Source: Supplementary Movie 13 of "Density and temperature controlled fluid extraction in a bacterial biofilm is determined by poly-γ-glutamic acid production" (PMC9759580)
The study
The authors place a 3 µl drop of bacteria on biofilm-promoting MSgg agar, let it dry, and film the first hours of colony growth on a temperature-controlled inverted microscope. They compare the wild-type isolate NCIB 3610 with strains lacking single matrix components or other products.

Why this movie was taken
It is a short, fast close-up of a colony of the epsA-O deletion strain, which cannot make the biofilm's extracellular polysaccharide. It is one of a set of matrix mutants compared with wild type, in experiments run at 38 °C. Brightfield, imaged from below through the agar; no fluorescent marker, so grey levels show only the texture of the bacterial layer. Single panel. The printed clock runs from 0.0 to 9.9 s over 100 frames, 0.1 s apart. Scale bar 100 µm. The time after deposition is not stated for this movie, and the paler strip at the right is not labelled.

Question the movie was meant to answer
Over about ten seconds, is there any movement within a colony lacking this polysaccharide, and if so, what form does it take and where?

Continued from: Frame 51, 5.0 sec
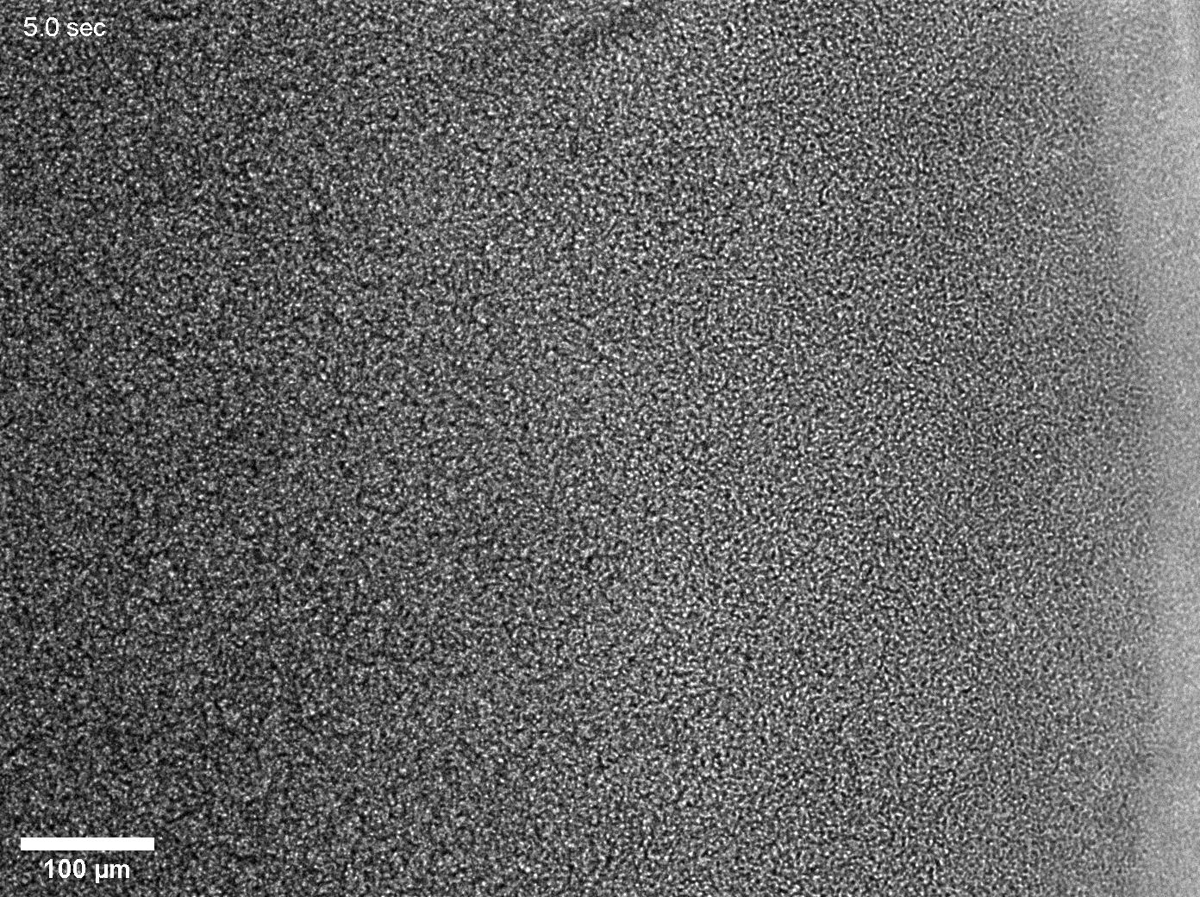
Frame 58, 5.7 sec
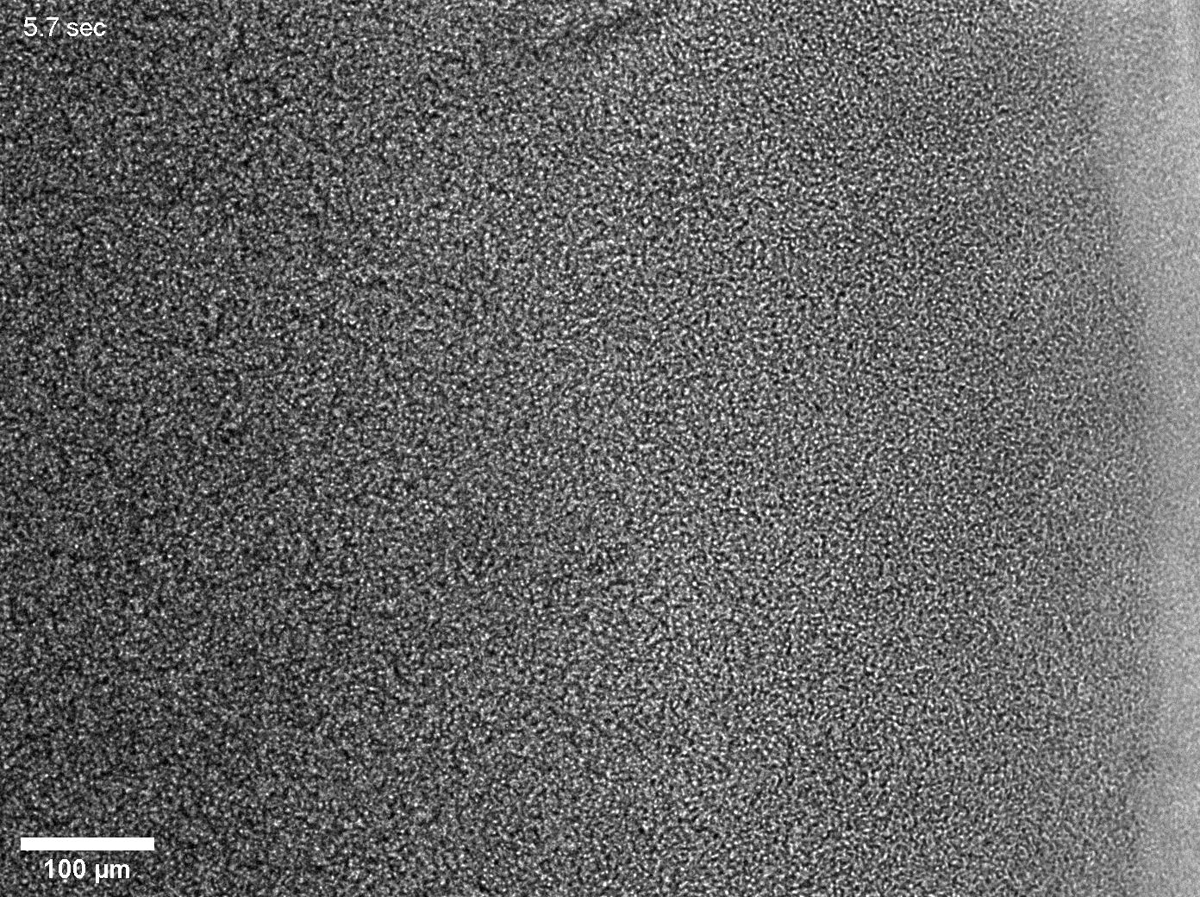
The mutant's cells form fresh whirls as earlier ones fade. From 5.0 to 5.7 s two whirls turning in opposite senses lie about 170 and 200 µm from the margin, with rims at roughly 8 µm/s, and a stream of about 14 µm/s appears some 300 µm inside the edge. Brief flow therefore reaches well inward, although typical speeds still fall with distance from the edge.

Stirring of this kind can matter to the cells. By folding fluid from well-supplied and depleted places together, it should spread oxygen and nutrients faster than diffusion alone, though nothing in this movie measures them.

In the interior a compact dark cluster a few micrometres across stays from about 5.4 to 5.6 s and is no longer distinct at 5.7 s. This is an ordinary lifetime for the slow texture there, so it does not mark a jammed region. The margin and oblique feature stay put: the stirring remains internal and the colony does not visibly spread.

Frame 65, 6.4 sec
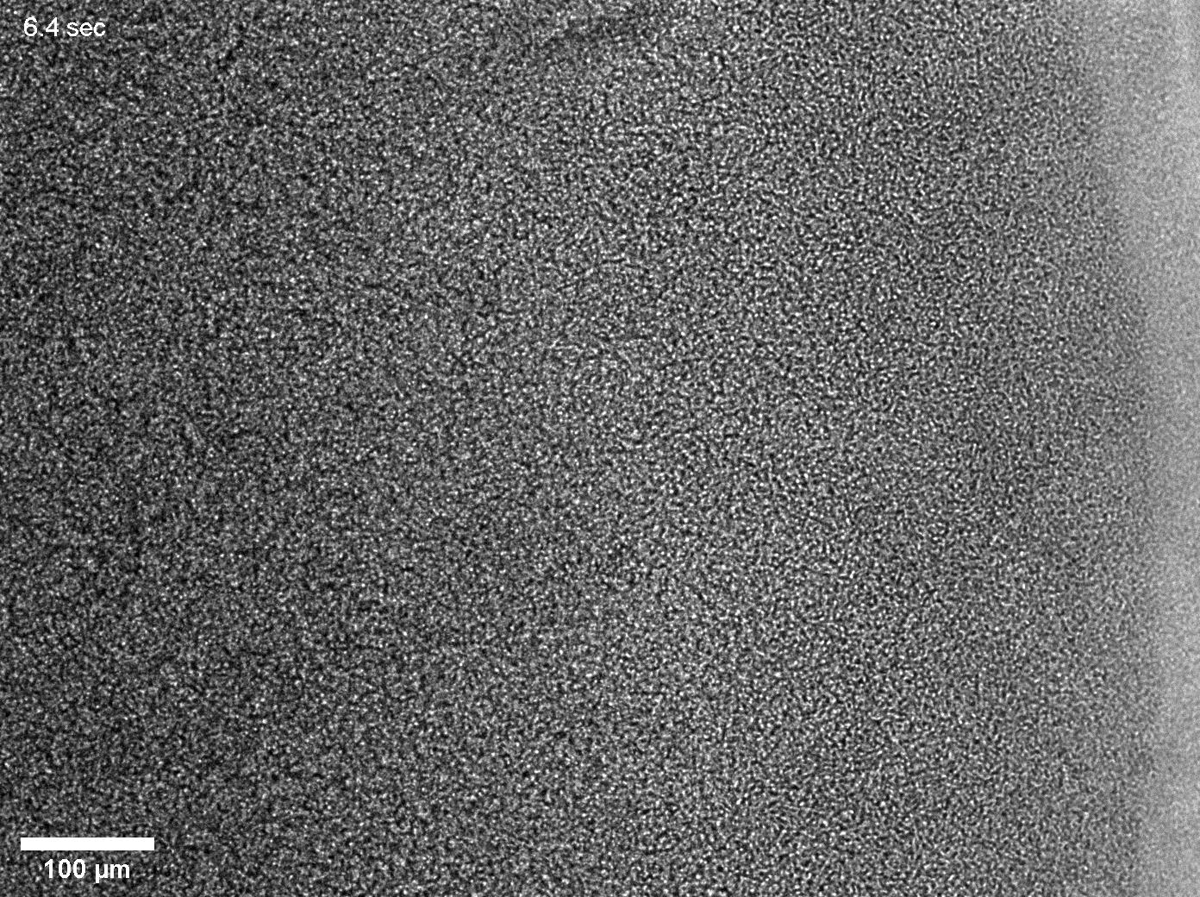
The mutant's cells keep up the same collective flow. From 5.7 to 6.4 s a stream about 135 µm from the margin runs inward at roughly 15 µm/s, while whirls at about 160 and 240 µm turn at 7–8 µm/s around their rims. Streams inward, outward and along the edge occur at different places and times and cancel over the band, so the average drift is negligible, under about 0.3 µm/s.

Whirls turn in both senses about equally often. That argues against a single imposed current, such as evaporation or a steady surfactant-driven flow, and fits stirring by many swimmers. A surfactant gradient could still help thin the film or modify the flow.

At the inner side of the band a faint darker patch roughly 20–30 µm across stays put while grains over it change. It could be a thicker cluster or a mark in the agar. The margin and oblique feature hold still. Only comparison with a non-flagellated strain could establish that flagella are required.

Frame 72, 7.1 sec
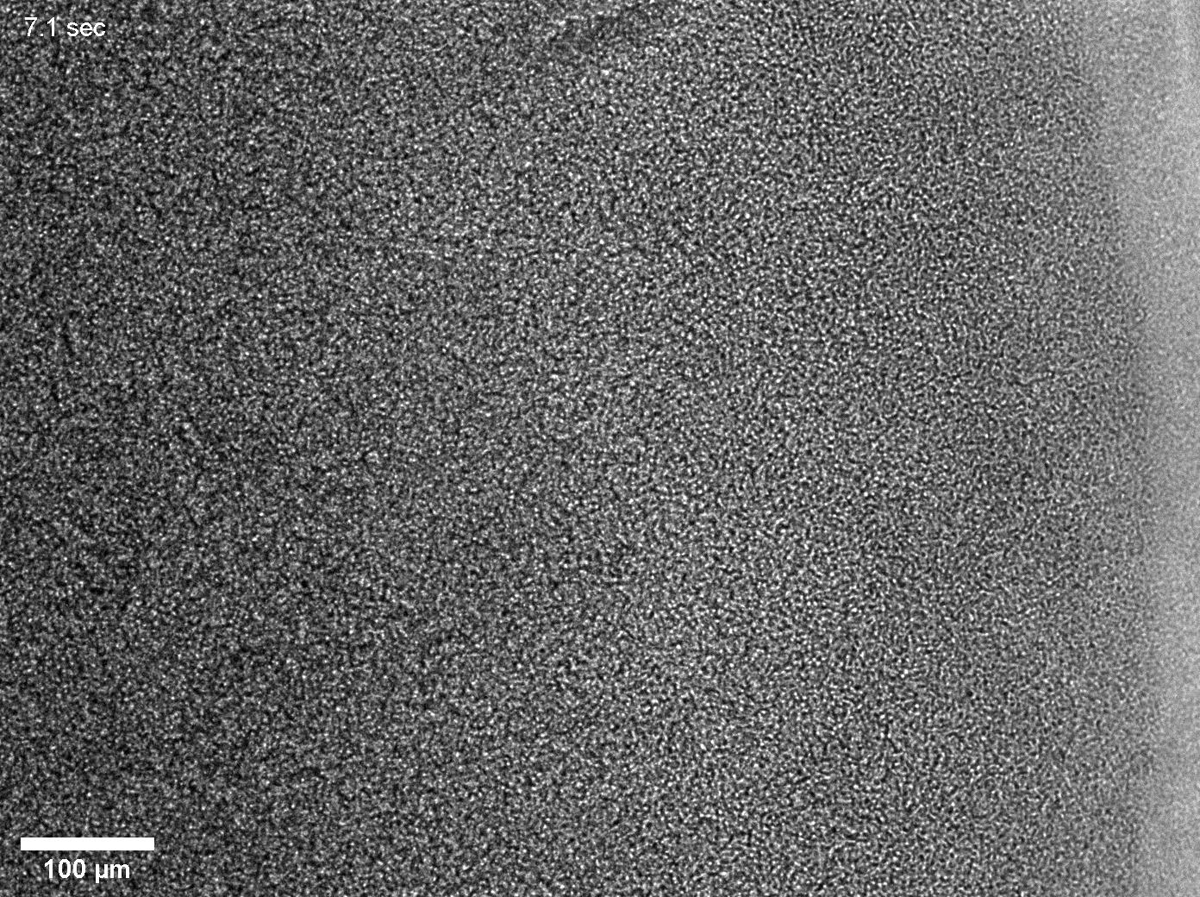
The mutant's cells again pair their whirls: from 6.4 to 7.1 s two of opposite sense sit about 45 µm apart, roughly 95–135 µm from the margin, with a stream of about 13 µm/s close between them. Speeds in the band are unchanged, so the swimmers are not tiring.

Deep in the interior the picture is different. Grains there move at only about 2 µm/s, a short oblique mark holds its position from 6.4 to 7.1 s, and a faint bright streak nearer the middle of the layer stays from about 6.8 s. Non-swimming cells are one possible reason. In other work, *B. subtilis* populations include sessile chains and separated, flagellated swimmers, the latter state driven by the sigma factor SigD (PMC13277317). Losing the eps operon need not abolish that split. A thicker layer in which opposing flows overlap could look just as slow, so this remains a guess.

The margin does not advance.

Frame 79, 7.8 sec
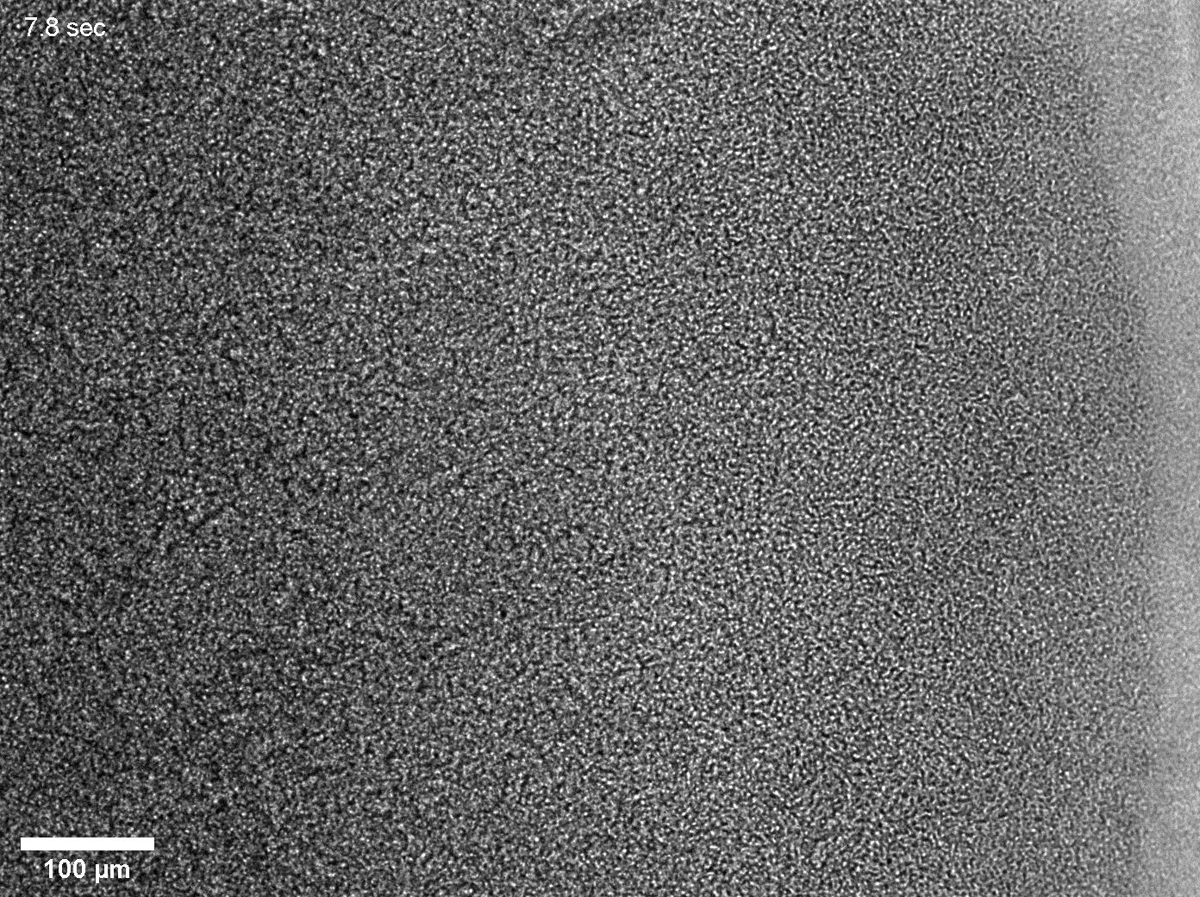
The mutant's cells drive one of their stronger flows: from 7.1 to 7.8 s a stream about 190 µm from the margin runs inward at roughly 15 µm/s beside a whirl whose rim turns at about 9 µm/s. A second whirl of the same sense turns nearby, at about the same distance from the edge. Flow at this speed is within the range of swimming *B. subtilis*, and growth is far too slow to produce it.

In the deep interior, far from these flows, a wavy line and an oblique dark line, each roughly 30–50 µm long, hold their places from about 7.6 to 7.8 s. They could be chains of unseparated cells coming into view as others above or below them move, or brief alignment of rods. They lie where the texture is slow, so their stillness says nothing about the streams near the edge.

The short oblique mark seen at 7.1 s is no longer distinct, so a permanent mark on the agar is a poor explanation for it. The margin does not advance.

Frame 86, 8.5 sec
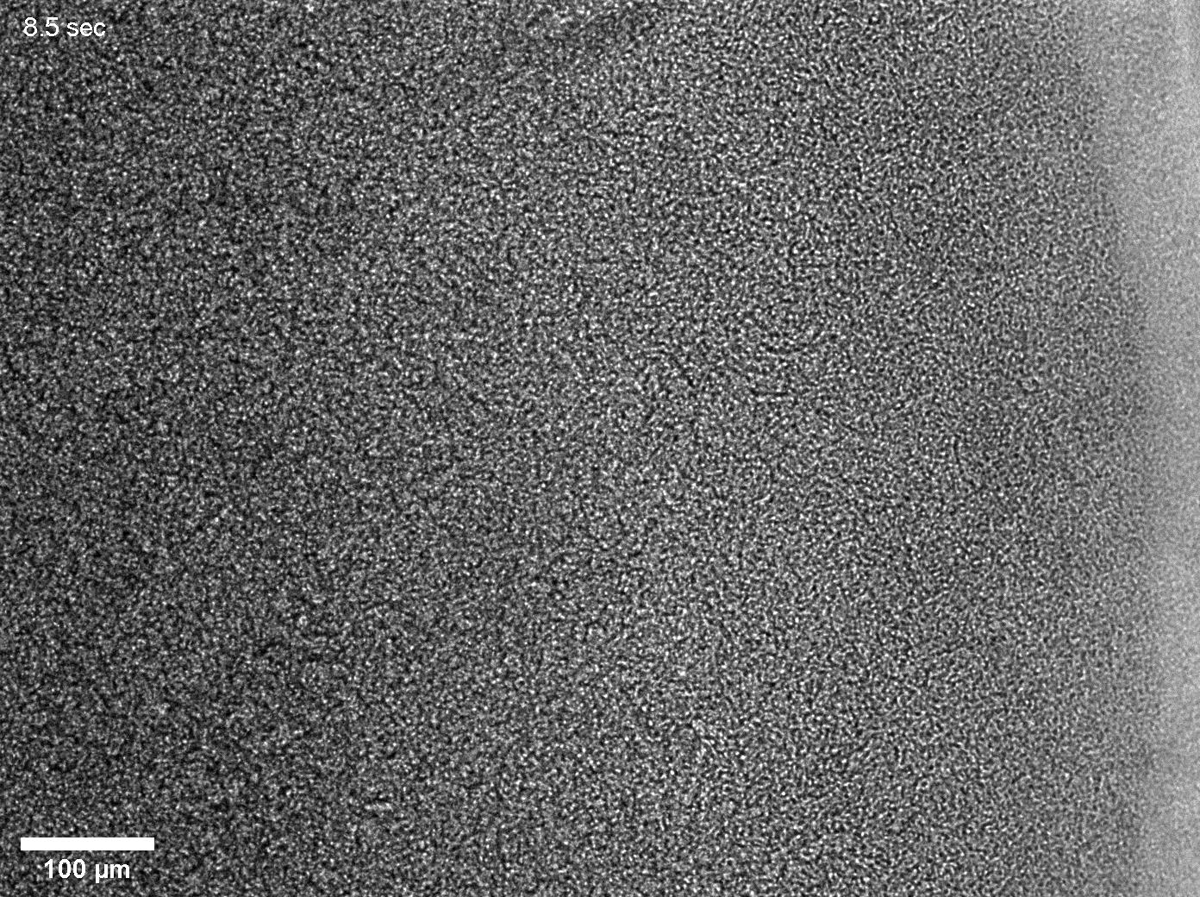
The mutant's cells continue their collective flow, and one whirl about 200 µm from the margin keeps its place from the previous second to 8.5 s, with a stream of about 14 µm/s running beside it, parallel to the edge. Whirls can therefore anchor for a second or more while the cells in them are renewed.

Two thin lines stay still against this background. In the deep interior, the oblique line is sharpest near 8.1–8.2 s and fades by 8.5 s. About 280 µm from the margin, where the flow is weaker, a dark line roughly 30 µm long emerges at about 8.2 s and is distinct at 8.5 s. Both are straighter and stronger than most chance alignments of grains. They could be chains of non-swimming cells that drift into the focal depth, or rods briefly aligned.

Marks beneath the layer are unlikely, because both lines appear from nothing. The margin does not advance, so stirring remains internal.

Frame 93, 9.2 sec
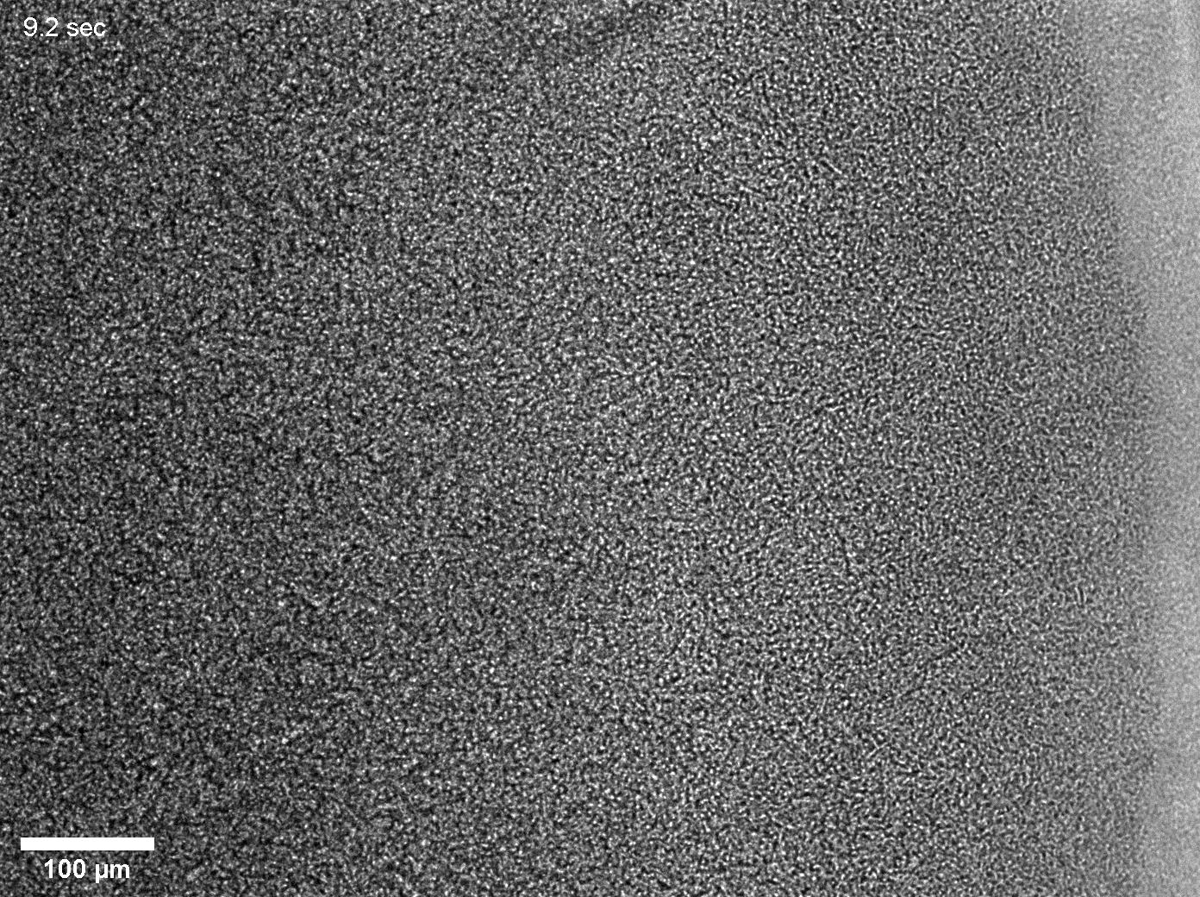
The mutant's cells keep streaming close to the end of the movie. From 8.5 to 9.2 s a stream of about 14 µm/s runs obliquely inward some 130 µm from the margin, alongside a whirl about 140 µm from it whose rim turns at roughly 8 µm/s. Whirls of both senses fill the band as densely as at the start.

The line about 280 µm from the edge fades over this interval, and other short oblique lines are faintly visible. In the deep interior a small bright oblique mark holds its place from about 9.0 to 9.2 s. Lines that last about half a second and then fade without travelling could be rods that briefly lie parallel, or chains leaving the focal depth. They are separate from the streams, which show themselves as grains moving together.

The boundary stays fixed. In a swarm colony of *B. subtilis*, internal flow was fast when the edge advanced slowly and weak when it advanced fast (PMC4613199); a vigorous interior behind a still margin fits that relation, though ten seconds is too short to judge spreading.

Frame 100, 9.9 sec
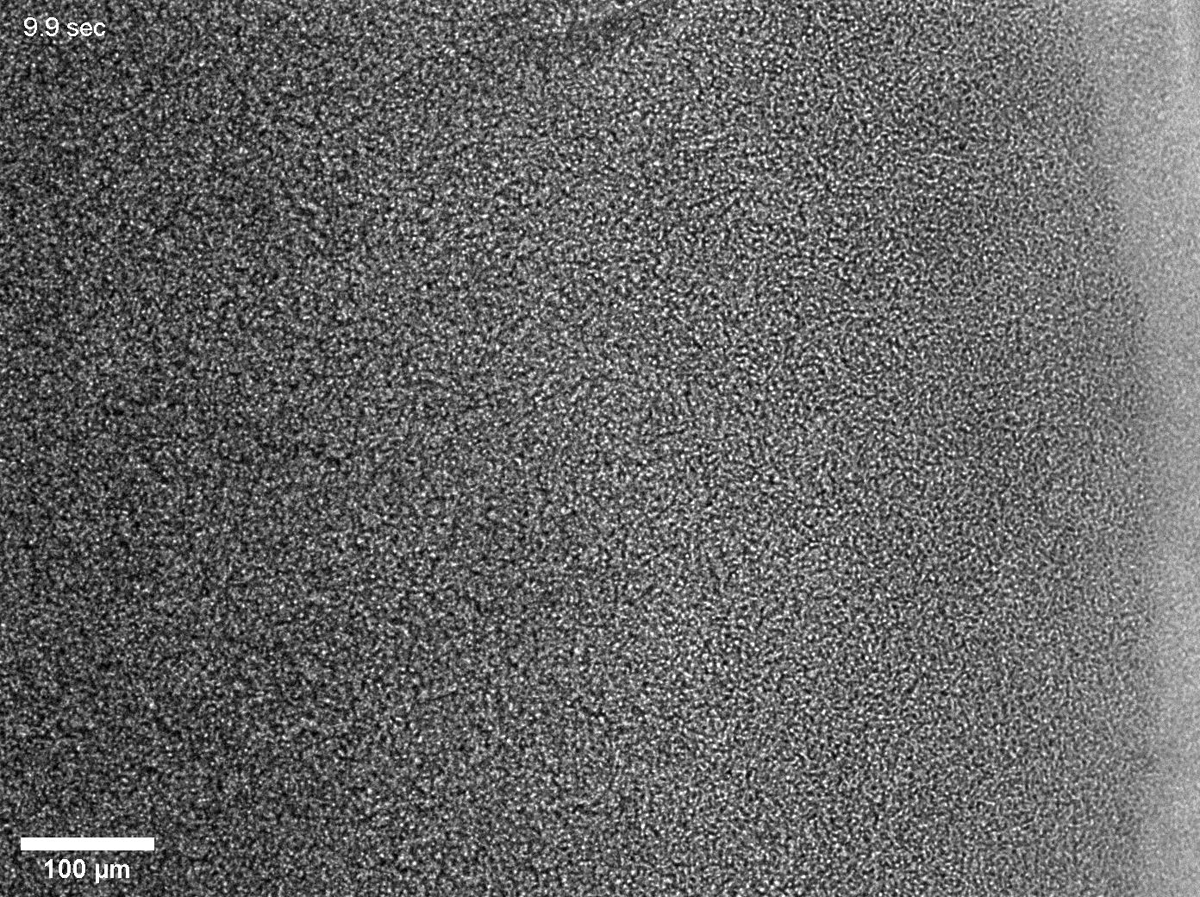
The mutant's cells end the movie as they began, stirring the layer in streams and whirls with no sign of slowing. From 9.2 to 9.9 s the stream about 130 µm from the margin still runs at roughly 15 µm/s beside its whirl, which has shifted only slightly.

Over ten seconds, then, movement is collective near the edge and slow deep inside. Whirls roughly 30–40 µm across, turning in both senses, form and decay over about half a second to a second, and some last longer. Typical speed is 5–6 µm/s within about 200 µm of the margin, falls to about 3 µm/s some 400–500 µm in, and is lower still beyond. Cells move right up to the margin, more slowly in the last 30 µm, yet the boundary does not advance. These are speeds of grains, so single rods may swim faster.

Flagellar swimming remains the probable driver. Loss of polysaccharide, loss of the EpsE clutch, or neither could explain it; wild type and a non-flagellated strain are needed to tell.

